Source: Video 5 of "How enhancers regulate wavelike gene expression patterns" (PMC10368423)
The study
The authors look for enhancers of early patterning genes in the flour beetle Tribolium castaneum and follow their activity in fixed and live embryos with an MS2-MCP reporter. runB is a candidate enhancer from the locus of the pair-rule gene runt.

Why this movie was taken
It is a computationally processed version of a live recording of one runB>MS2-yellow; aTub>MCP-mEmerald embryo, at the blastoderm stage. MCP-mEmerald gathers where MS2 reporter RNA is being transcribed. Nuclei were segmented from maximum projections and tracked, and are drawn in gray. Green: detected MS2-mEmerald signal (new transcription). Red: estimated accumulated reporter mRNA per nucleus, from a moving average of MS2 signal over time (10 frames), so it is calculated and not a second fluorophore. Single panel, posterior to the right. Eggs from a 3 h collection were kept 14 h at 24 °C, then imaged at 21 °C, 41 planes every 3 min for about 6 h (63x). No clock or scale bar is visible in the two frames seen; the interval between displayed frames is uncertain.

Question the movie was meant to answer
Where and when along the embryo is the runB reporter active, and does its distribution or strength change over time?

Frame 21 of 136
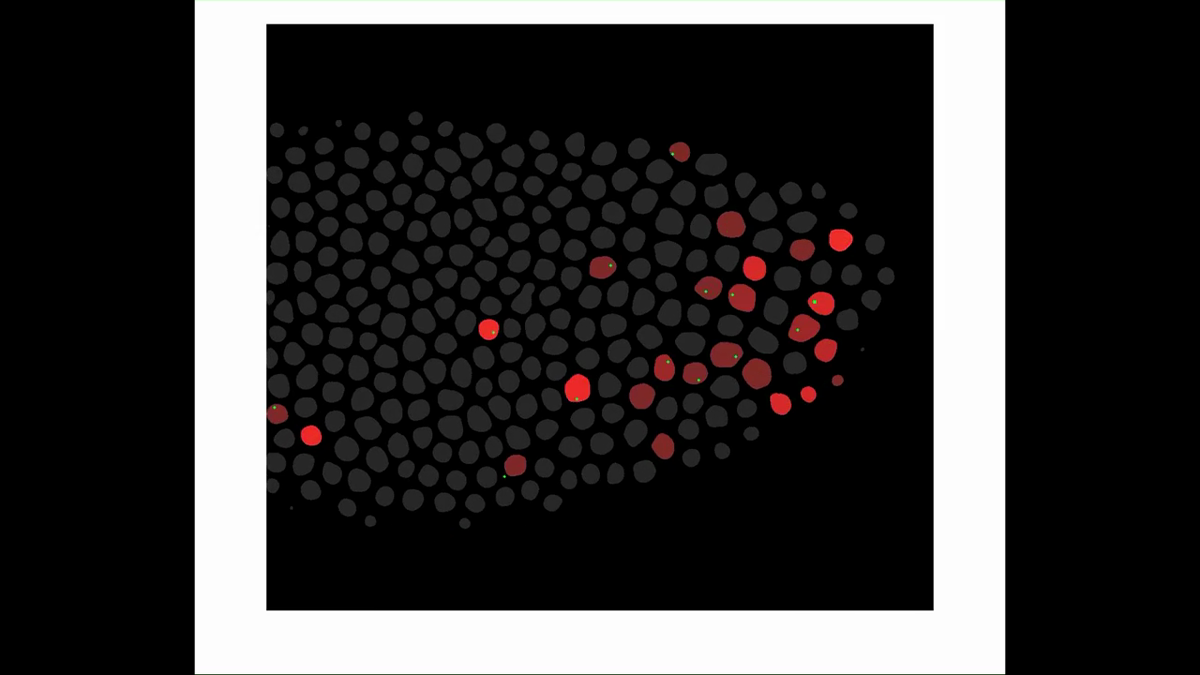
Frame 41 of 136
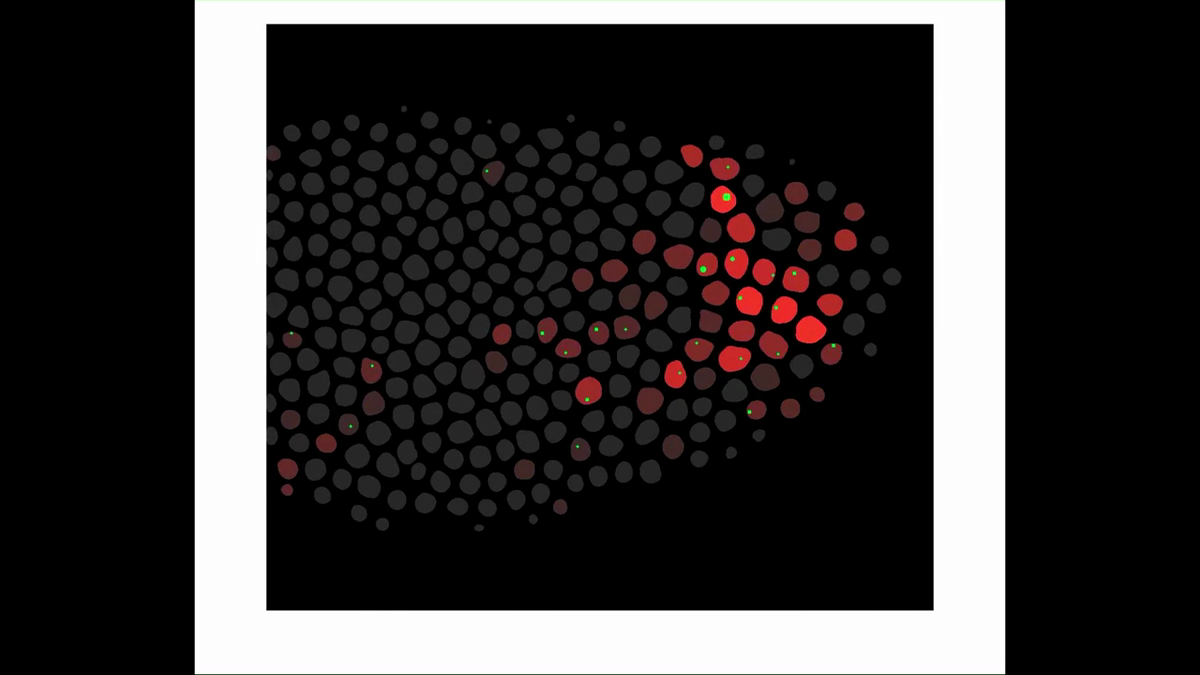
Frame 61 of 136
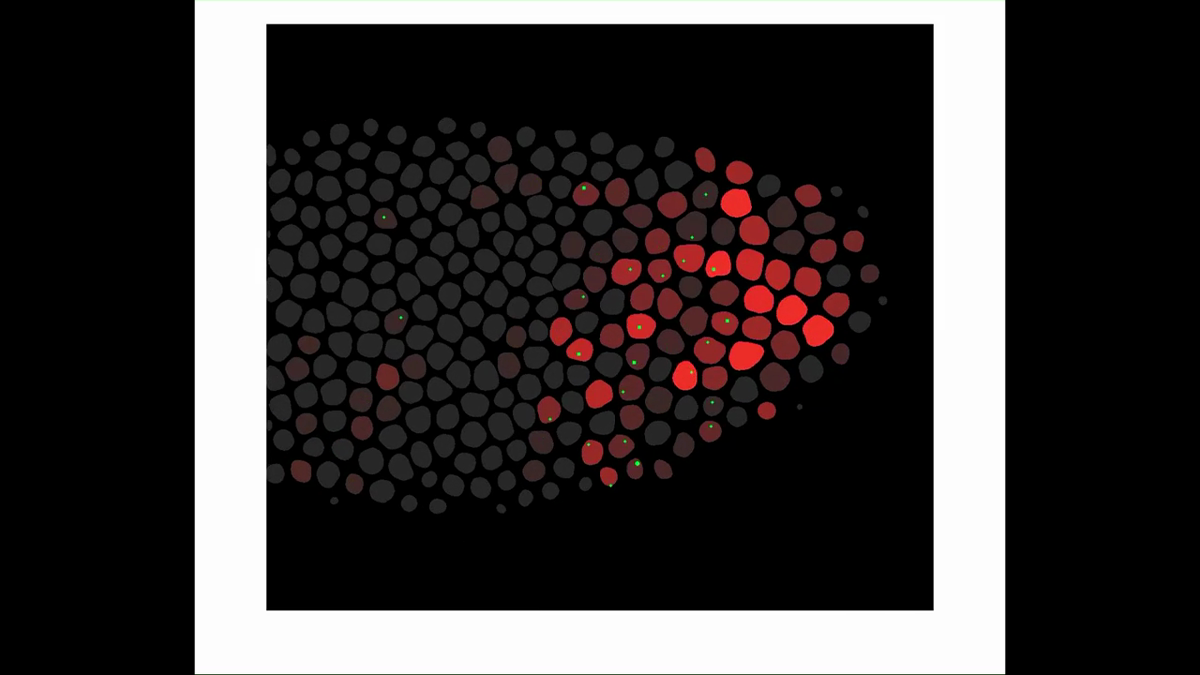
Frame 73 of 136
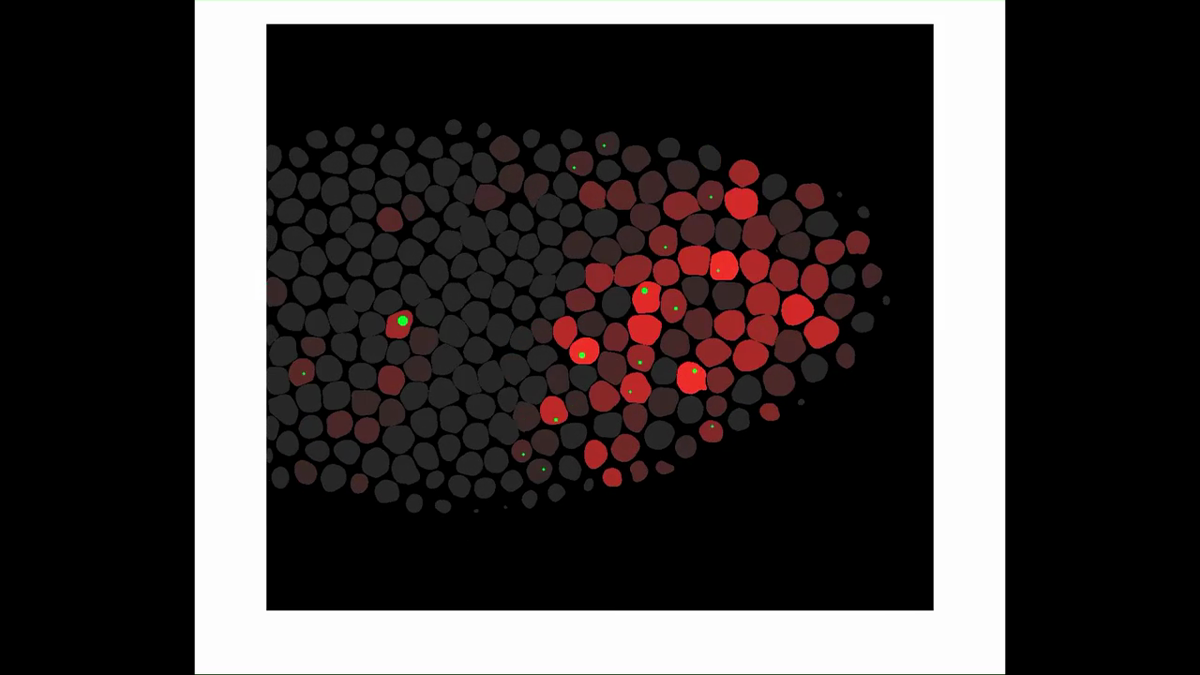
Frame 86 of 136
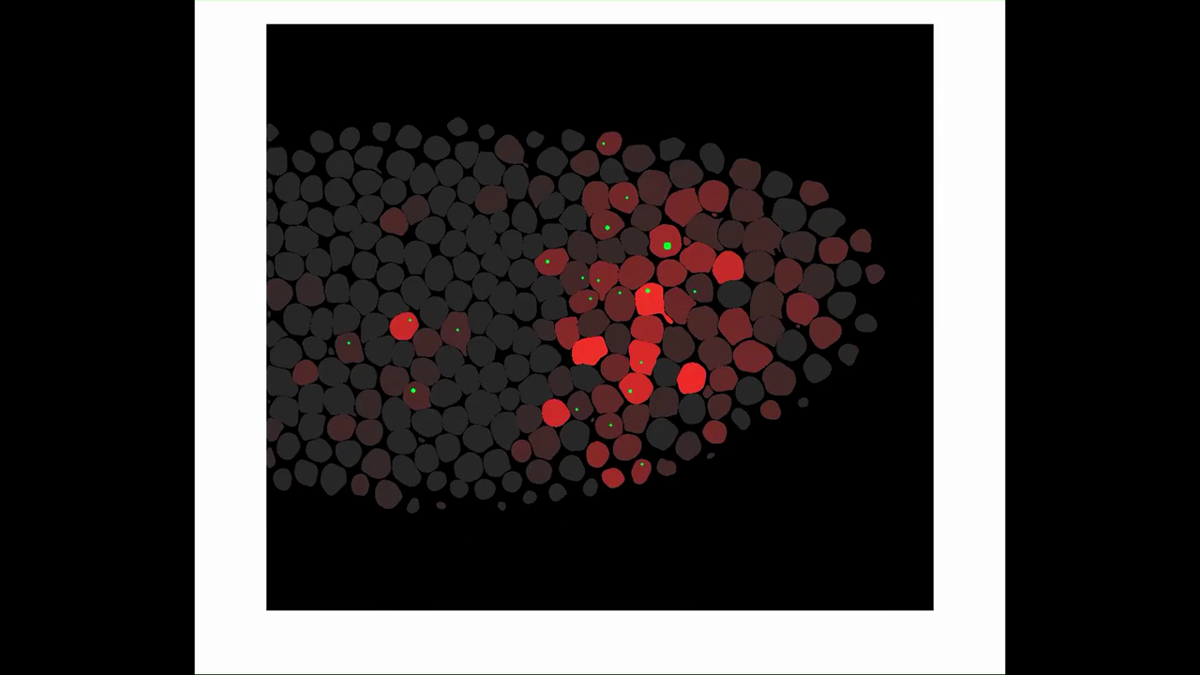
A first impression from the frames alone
The active phase may last longer in anterior nuclei than in posterior nuclei. Seen: the strong nucleus in the posterior part of the early band shows spots from about frame 21 to 53 with one gap, then stays off. A strong anterior-side nucleus shows spots from about frame 61 to 129 with one gap near frames 86-91, about twice as long. Inference: if general, the wave is more than a delayed copy of one pulse; the whole on-then-off sequence runs slower anteriorly, as expected if a posterior factor sets its speed. This rests on two traced nuclei, late segmentation is poor, and both were chosen for being strong.

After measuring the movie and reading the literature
Forward beetle nuclei stay active about twice as long
In one flour-beetle embryo, nuclei in the final stripe keep switching a runt reporter on and off for about twice as long as nuclei nearer the tail, without firing more brightly or more densely, which suggests that shut-off is delayed there; the cause was not tested.

First, what cannot be tested. There is one runB embryo, the film ends before the stripe fades, and nothing perturbs Caudal or Wnt. Any cause is therefore inference.

The reader's two traces are real. The posterior nucleus fires at frames 21-33 and 41-53 and stops; the anterior one fires at 61-81 and 93-129, and also at 33-53, which was missed. The anterior nucleus is the most active of 258, so the pair proves little alone.

The population agrees. Among nuclei with at least three spots, 12 of 22 in the stripe, 5 of 19 in between and 1 of 25 at the posterior span 16 or more of the 34 distinct images. Median spans, treating unfinished nuclei as censored, are 21, 12 and 8. The spread of firing times in single nuclei rises too, without the two traced nuclei. Regional widening repeats in the raw recording of the same embryo at three thresholds; the single-nucleus trend repeats at two.

Several measurements go against a simple stretching of the whole sequence. Consecutive-spot runs are no longer in the stripe (2.45 against 2.16, p=0.43), and 25 nuclei behind x=400 show no trend. The densest cluster of spots is not significantly longer (p=0.064), and among the 51 nuclei that finished, the span trend is marginal, p=0.05. Twelve of 22 stripe nuclei had not shut off. I favour delayed or arrested shut-off, as a wave freezes into a stripe. Slowing stays possible: both fronts slow, widths rise in intermediate tissue, and firing within the span is somewhat sparser in the stripe, 0.45 against 0.57.

The source paper partly has this. Its Figure 6D kymograph of this embryo shows brief posterior and lasting anterior activity, but the text describes rising strength and stabilisation. Figure 6-supplement 1 adds no timing.

What is left is a split of that strength. Stripe nuclei make 6.4 spots each against 3.4, and activity is 23 against 12 images wide, while peak active fraction is 0.36 in both and spot brightness does not differ. So here the gain goes mainly with time spent active. In Drosophila eve stripes, by contrast, bursts become more frequent and larger at constant length. Caudal control of pair-rule frequency in Tribolium and anterior slowing in zebrafish are known. Replicate embryos filmed to the end of the stripe would decide.

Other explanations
1. The whole on-then-off sequence is stretched by a posterior speed factor (about 25%; may coexist with the above). For: both fronts slow, widths rise over several bins, sparser firing in the span. Against: run length unchanged (p=0.43), main cluster not significantly longer (p=0.064), no trend at x 400-600 in 25 nuclei. Run length may reflect promoter kinetics that a slower clock would not alter, so this is not decisive.
2. Lost posterior detection (about 5%). Nuclear brightness falls alike at x 430-530 (38 to 24) and in the stripe (40 to 28); the pole, x 530-600, falls more (36 to 19). Excluding the pole, x 345-530 still gives rho -0.42, p=0.02, n=30.
3. Stray spots lengthening spans (about 5% as the whole cause; some inflation likely). Background 1.6% per nucleus-image; at the loosest raw threshold (14%) the within-nucleus trend is not significant, p=0.15. The trend survives allowing for spot number.
4. Identity swaps. Only 71-87% of tracks re-snap to a nucleus in the last 10 images, so late single-nucleus spans are uncertain; regional widths depend less on identity.
5. Mixed timing within a region. Part of the regional width may be this, but spread within single nuclei also rises.

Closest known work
Nearest: PMC10368423 (source, opened): same embryo, duration contrast visible in Figure 6D; interpreted as strength and stabilisation. Left as new: per-nucleus counts, and that the gain goes with longer activity, not with peak active fraction or spot brightness.
PMC4199486 (passages opened): Caudal sets Tribolium eve oscillation frequency, waves freeze anteriorly, caudal RNAi lengthens cycles at the posterior end. Same principle; fixed embryos, endogenous eve, no single-nucleus durations.
PMC7864633 (passages opened): Drosophila eve by MS2; nuclei switch between active and quiescent states; within stripes burst separation falls and amplitude rises at constant burst duration. Same method and constant burst length; differs because here amplitude and peak active fraction do not rise.
PMC10802376 (passages opened): zebrafish her1 MS2, oscillation period rises toward the anterior; full cycles, not one pulse.
PMC11643631 (passages opened): zebrafish Her1 protein, single cells slow and arrest.
PMC11627552 and PMC6329609: abstract openings only.

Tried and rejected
Video frames as time: only 34 distinct images; 3 min each would give 102 min, the stated recording is about 6 h. Fixed raw thresholds 4-10 in Video 4 mark spots widely, including in quiet tissue; brightness-normalised ones used instead. Persistence: P(on 10 images later, given on) is 0.32 anterior versus 0.03 posterior, but an identity-free null gives 0.28 versus 0.04, so this mostly reflects the regional window, not memory in single nuclei. Uncensored-only spans: biased short, weak trend. hbA as control: already active at start.

